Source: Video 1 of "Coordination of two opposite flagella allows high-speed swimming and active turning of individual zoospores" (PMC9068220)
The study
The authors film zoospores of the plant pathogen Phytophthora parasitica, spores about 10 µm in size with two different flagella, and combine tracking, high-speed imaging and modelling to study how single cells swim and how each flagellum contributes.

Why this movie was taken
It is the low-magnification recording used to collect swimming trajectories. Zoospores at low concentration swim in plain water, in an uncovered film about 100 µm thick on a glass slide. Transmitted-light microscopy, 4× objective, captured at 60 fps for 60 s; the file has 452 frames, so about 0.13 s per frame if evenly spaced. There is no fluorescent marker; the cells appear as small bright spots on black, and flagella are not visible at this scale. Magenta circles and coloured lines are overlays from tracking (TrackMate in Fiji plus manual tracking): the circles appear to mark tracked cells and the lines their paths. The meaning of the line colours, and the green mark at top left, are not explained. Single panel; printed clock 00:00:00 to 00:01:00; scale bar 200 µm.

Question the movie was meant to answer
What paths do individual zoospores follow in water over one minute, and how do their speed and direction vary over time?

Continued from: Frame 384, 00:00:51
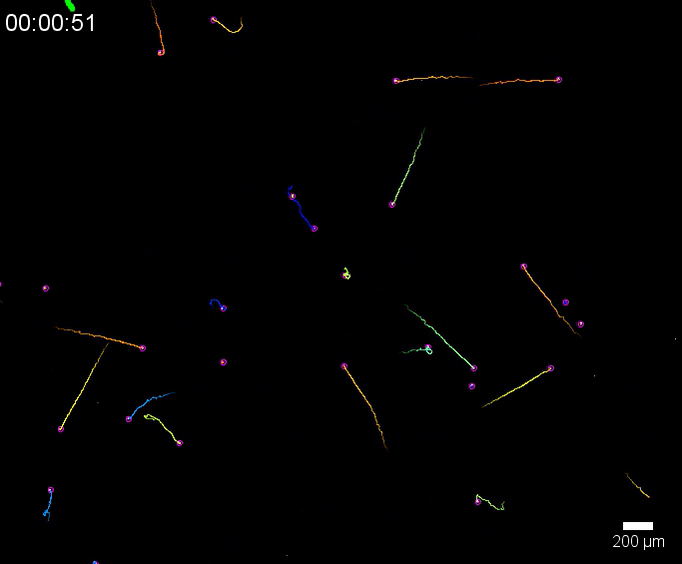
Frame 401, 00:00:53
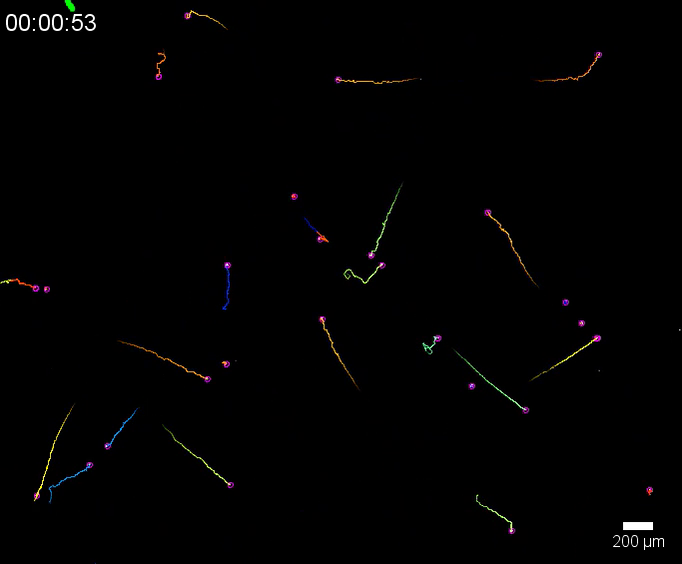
Zoospores near neighbours keep changing swimming state, but mostly on their own schedule. The newcomer's former partner finally leaves its coil, runs about 150 µm and turns sharply while the nearest runner is still roughly 300 µm away, so the turn looks intrinsic. That runner then comes within about 100 µm, still at roughly 170 µm/s.

The former tight circler loses thrust again about 350 µm past the stationary cell, stopping and backing up slightly. It can therefore stop without a close neighbour, which makes contact a less necessary explanation for its earlier halt.

In the upper right, one of the swimmers that had met another now bends about 50–60° without stopping, seconds after the encounter; its partner stays straight, so a lasting effect is unlikely. At lower left, a cell turns sharply and speeds up to about 160 µm/s, while a runner holds a nearly straight course at about 200 µm/s.

At the left edge, a swimmer ends about 70 µm from a stationary cell, with no visible response yet.

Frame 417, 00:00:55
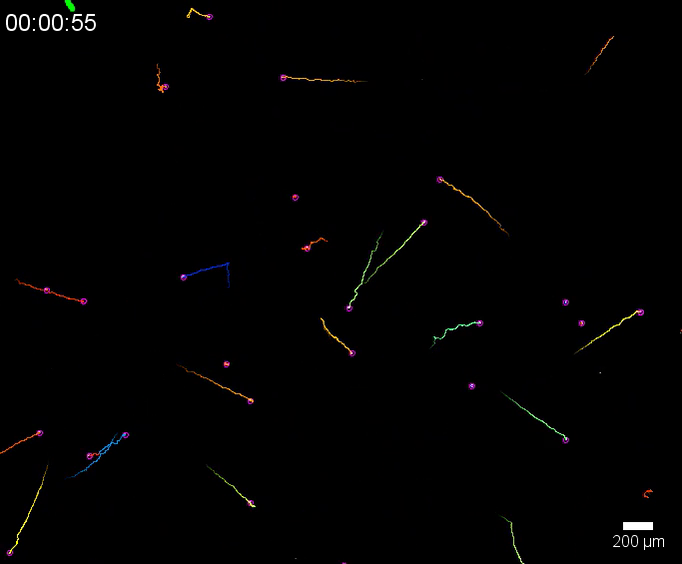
Zoospores now make two of the movie's closest passes, with different outcomes. At the left edge, the swimmer runs straight over the stationary cell's position in projection and continues at about 160 µm/s; neither cell visibly responds. At lower left, two opposing swimmers merge into one tracked spot. Afterwards one cell heads up and right at about 150 µm/s, the other creeps left at roughly 50 µm/s. Both emerge close to where their approach paths would carry them, so they most likely passed: the ascending cell kept its speed and the descending one lost about half of its. A rebound is less likely but not ruled out because the track restarts. Contact is plausible, though depth is unknown.

The central pair separates undeflected, at about 175 and 190 µm/s, and the cell that had curled near the newcomer's path regains about 140 µm/s.

Isolated cells still reorient: one near the centre reverses almost at once, and one left of centre turns about 105°. The likely newcomer finally brakes alone after some 13 s of running.

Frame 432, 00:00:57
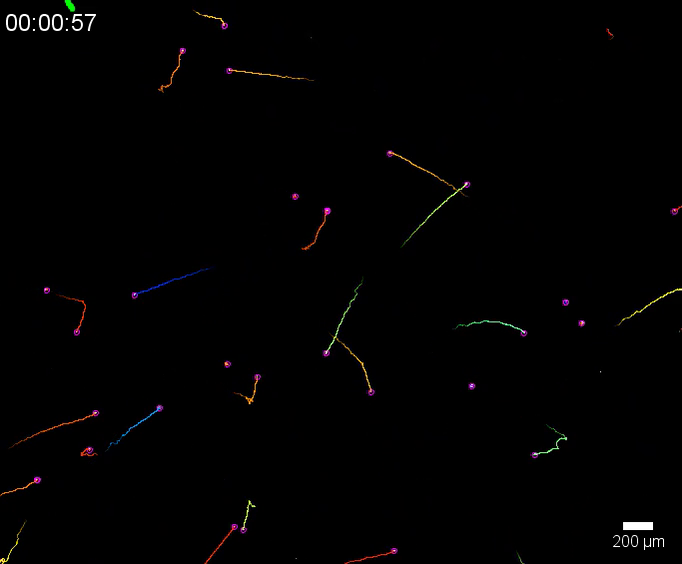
Zoospores again reorient alone through several routes. Left of centre, one halts for about a second, then turns roughly 100° and leaves at about 160 µm/s; at lower right, an isolated cell doubles back in stages and reaches a similar speed. Right of centre, a third bends through a smooth arc without stopping, so its thrust probably became biased sideways rather than lost.

The swimmer that crossed the stationary cell at the left edge now turns nearly 90°, but some 250 µm beyond it, so contact is an unlikely cause. At lower left, the creeping member of the close encounter hooks back within about 60 µm, still without sustained thrust, while its partner keeps about 145 µm/s. An impact effect remains possible.

In the upper middle and centre, two runners cross paths left by others a little over two seconds earlier, at 170–190 µm/s, and neither follows them. Near the bottom, two opposing swimmers draw about 60 µm apart, both still moving; any response is not yet visible.

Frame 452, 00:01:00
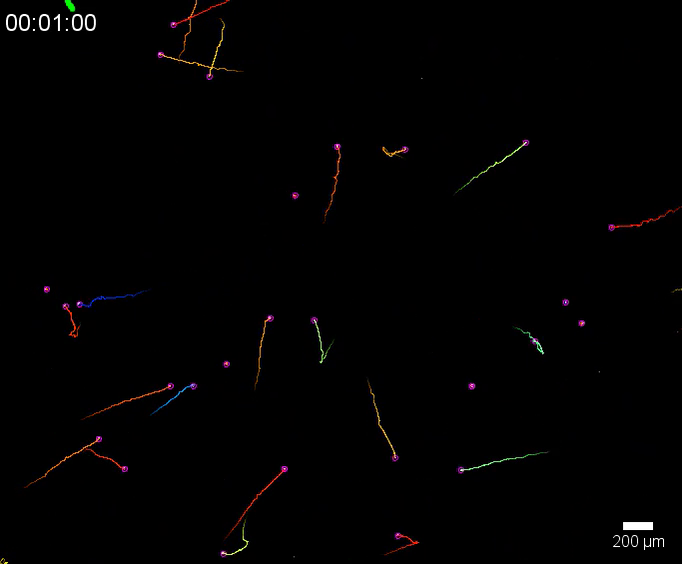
Zoospores end the minute still alternating runs with brief reorientations, with no visible fatigue: undisturbed runners keep 170–200 µm/s. At lower left, the creeping member of the close encounter regains about 105 µm/s, so any impact effect was temporary. Its partner halts seconds later, while a faster runner approaches from behind, still about 150 µm away.

The opposing pair near the bottom diverges. One holds about 200 µm/s; the other slows after passing about 60 µm away, then turns sharply once they are over 200 µm apart. A delayed response is possible, but it had only just restarted. Near the top, a swimmer passes within roughly 50 µm of another without deflecting.

Lone cells in the upper middle, centre, right half and lower right reverse, again favouring intrinsic changes in flagellar beating. The left-edge cell that crossed the stationary one doubles back too, ending about 90 µm from an approaching runner.

About six cells remain parked; encystment still cannot be told from long rest. Overall, speed is fairly steady within runs, while turns redirect each cell irregularly.

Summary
*Phytophthora parasitica* zoospores disperse on flagellar thrust, and here they alternated straight runs with brief reorientations throughout the minute. About two dozen tracked cells began widely scattered (00:00). By 00:07 most were swimming at roughly 120–205 µm/s, while about seven stayed parked. Runs ended in halts, reversals, coils or smooth arcs. The slow phase after a run usually lasted about half a second, but some cells shuffled for several seconds (00:34–00:38). By 00:20 two turning styles were clear: stopping and restarting, and steering without a stop. This probably reflects lost thrust in one case and sideways-biased thrust in the other, though flagella were not visible. Three cells met and stalled near 00:28, two of them coming within about 20 µm, then dispersed; two came near each other again by 00:38, but no lasting cluster formed. Close passes at 00:22, 00:48 and 00:55 mostly left courses unchanged. By 00:44 a lower-left cell that had rested for about 5 s moved again, so rest need not mean encystment. At 01:00 undisturbed runners still swam at 170–200 µm/s, with no visible fatigue.

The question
Individual zoospores follow straight or gently curved runs, typically of hundreds of micrometres but in about a quarter of cases near or above 1 mm, joined by irregularly timed turns. The longest unbroken swims carried single cells 3–4 mm in about 20 s. Speed is fairly steady within a run, falls during stop-and-turn events and usually recovers afterwards. Headings change by anything from a slight bend to full reversal, and turns in isolated cells point to an intrinsic cause. Other *Phytophthora* species likewise run and tumble, with speed dropping during the turn [PMC11554144]. The movie answers the question partly: paths and speed changes are clear (00:07, 00:20, 00:38, 00:48 and 01:00), but cells leave the field or the visible depth, tracks restart at crossings and motion is projected. Flagellar roles are beyond this scale; in a companion close-up described by the authors, a turning cell slows and rotates, steered by its anterior flagellum while the posterior one is immobile.

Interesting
1. Two neighbouring parked cells at right behave differently: one shifts only about 15 µm in the minute, the other about 110 µm, in line with a drifting faint speck nearby. The first may be attached or near the slide, the second suspended. The difference is fairly certain, the cause is not. Test with focal-depth imaging, gentle flow and a cyst-wall stain.

2. Turns with and without a halt may be distinct flagellar programmes, or extremes of one continuum. I am confident that both occur, less so that they are separate. Test whether speed during turns is bimodal, then film both flagella at high speed and magnification.

3. Zoospores often pass within tens of micrometres without turning, yet some stall near others (00:28, 00:55). Over the whole minute, runners stalled no more often near a neighbour than far from one: about 0.1 stalls per second of running beyond 400 µm, and only two in roughly 55 s of running within 100 µm. Any mutual influence is therefore weak, rare or dependent on contact; few close cases and unknown depth limit this. Test with three-dimensional tracking, comparing turn rates against neighbour distance and time-shuffled controls.

